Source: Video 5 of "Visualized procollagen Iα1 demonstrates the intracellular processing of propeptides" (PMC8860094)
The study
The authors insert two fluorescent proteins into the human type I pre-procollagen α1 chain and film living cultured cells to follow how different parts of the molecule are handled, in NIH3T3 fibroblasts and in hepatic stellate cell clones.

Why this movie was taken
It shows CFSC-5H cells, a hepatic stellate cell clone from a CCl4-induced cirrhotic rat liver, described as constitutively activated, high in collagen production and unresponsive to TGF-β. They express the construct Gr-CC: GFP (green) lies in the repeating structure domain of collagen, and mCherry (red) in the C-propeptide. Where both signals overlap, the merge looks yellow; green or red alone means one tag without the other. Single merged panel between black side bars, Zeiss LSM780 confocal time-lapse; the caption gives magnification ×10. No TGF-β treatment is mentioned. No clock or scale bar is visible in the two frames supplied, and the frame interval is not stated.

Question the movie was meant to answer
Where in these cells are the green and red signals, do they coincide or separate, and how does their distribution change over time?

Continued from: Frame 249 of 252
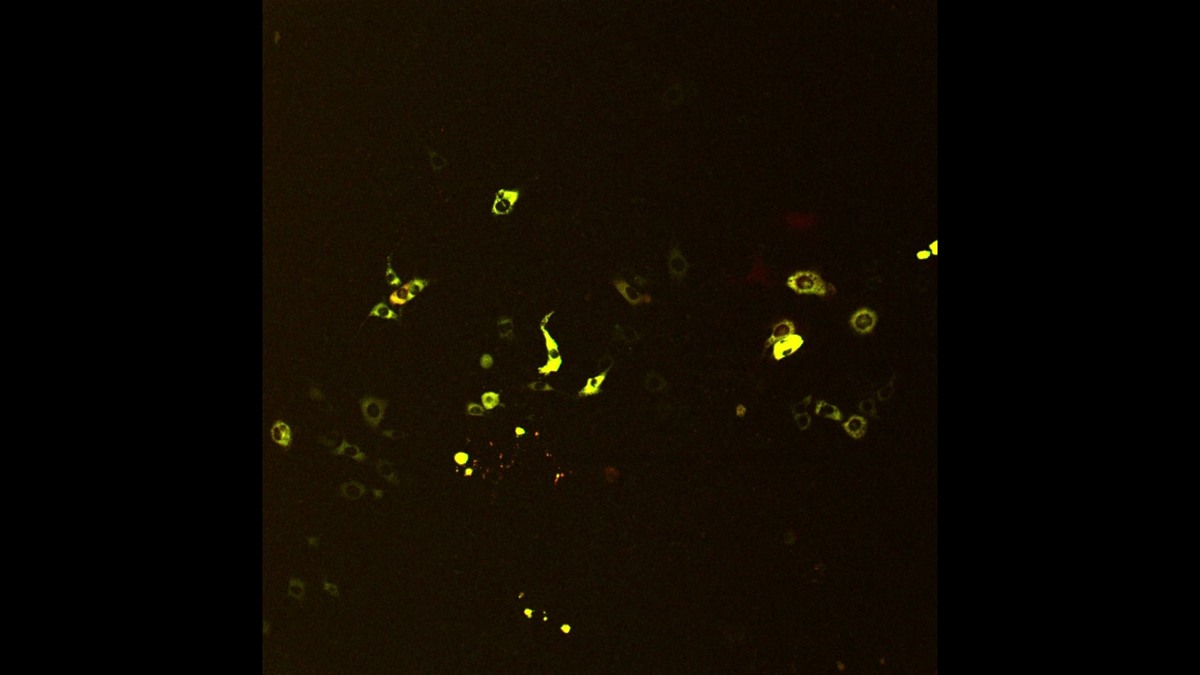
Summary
Procollagen α1(I) chains normally enter the ER, join through their C-propeptides, fold and pass through the Golgi; propeptide removal then permits fibril formation. Here GFP marks the repeating domain and mCherry the C-propeptide. From frame 1, most expressing stellate cells carry both tags around a dark nucleus, probably mainly in the ER.

The labelled cytoplasm follows cell shape. The isolated GFP-rich cell forks by frame 65, collapses to a triangle in one recorded step (frames 107–112), broadens by 160 and is diamond-shaped by 249. The bright spindle cell loses a prong between 179 and 191, then widens its surviving foot by 249. Actomyosin tension and adhesion turnover probably drive these changes, and neighbours do not act in step. The clustered middle cell stays mCherry-weighted throughout (mCherry/GFP about 1.2, against 0.74 in its neighbours) while both its tags rise by about half. In the isolated cell the ratio climbs steadily from about 0.58 to 0.75 as total mCherry grows about 2.4-fold and GFP 1.9-fold. No labelled fibrils appear. Real times are unknown: the frame interval is not given, and the video shows only about 42 distinct images, each held for about six frames.

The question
The movie answers it partly. GFP and mCherry mostly coincide in perinuclear cytoplasm and move together as cells change shape (frames 1–249). Separation appears mainly as differences between cells: the clustered middle cell favours mCherry throughout, while the isolated cell favours GFP but slowly approaches balance. mCherry also dominates the specks near compact bodies, the nuclear area of at least one cell, and two faint patches with no detectable GFP, all present from frame 1. I saw no tag leave a cell or split from its partner. At ×10 with saturated cells, overlap cannot prove intact molecules, and the movie cannot show where cleavage occurs or rule out secretion.

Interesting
1. The isolated cell gains both tags and drifts from GFP-rich toward balance. Field-wide bleaching does not explain this, because the clustered cells keep their ratios. I favour a recently expressing cell whose slower-maturing mCherry is catching up (mCherry matures more slowly than GFP in yeast, PMC5802385), with moderate confidence; retained C-propeptide after loss of the GFP-tagged domain is the alternative. Blocking synthesis, swapping the tags and blotting for free C-propeptide would separate them.

2. mCherry exceeds GFP over the nuclear area of one bright cell (ratio 1.3–1.9, against about 0.87 in its cytoplasm), more than GFP bleed-through or cytoplasmic blur at that ratio would give. In a second cell, beside a saturated neighbour, the excess is inconsistent. A cleaved fragment, mCherry-rich vesicles over the nucleus or red autofluorescence remain possible. The two mCherry-only patches raise the same question, and a similar patch appears beside the cells in the paper's z-series of this clone. Untransfected controls, a nuclear stain and C-propeptide staining would help.

3. The mCherry-leaning specks persist and spread locally (frames 1–249). They could be debris in lysosomes of unlabelled cells, with GFP quenched by acid, or C-propeptide-rich material. In other cells, a portion of newly made procollagen is delivered to lysosomes (PMC6331724). I have low confidence in either. A LAMP1 or lysosomal dye, a membrane marker and bafilomycin would test this: recovery of GFP would indicate quenching.

4. The cell above the neighbouring pair rounds up, and its dark nucleus becomes indistinct (frames 1–129); it remains a small disc to frame 249 without dividing. It may be detaching or dying, perhaps from ER stress; I have moderate confidence in rounding and low confidence in the cause. Annexin V, a caspase reporter and a CHOP reporter, compared with untagged collagen, would test this.

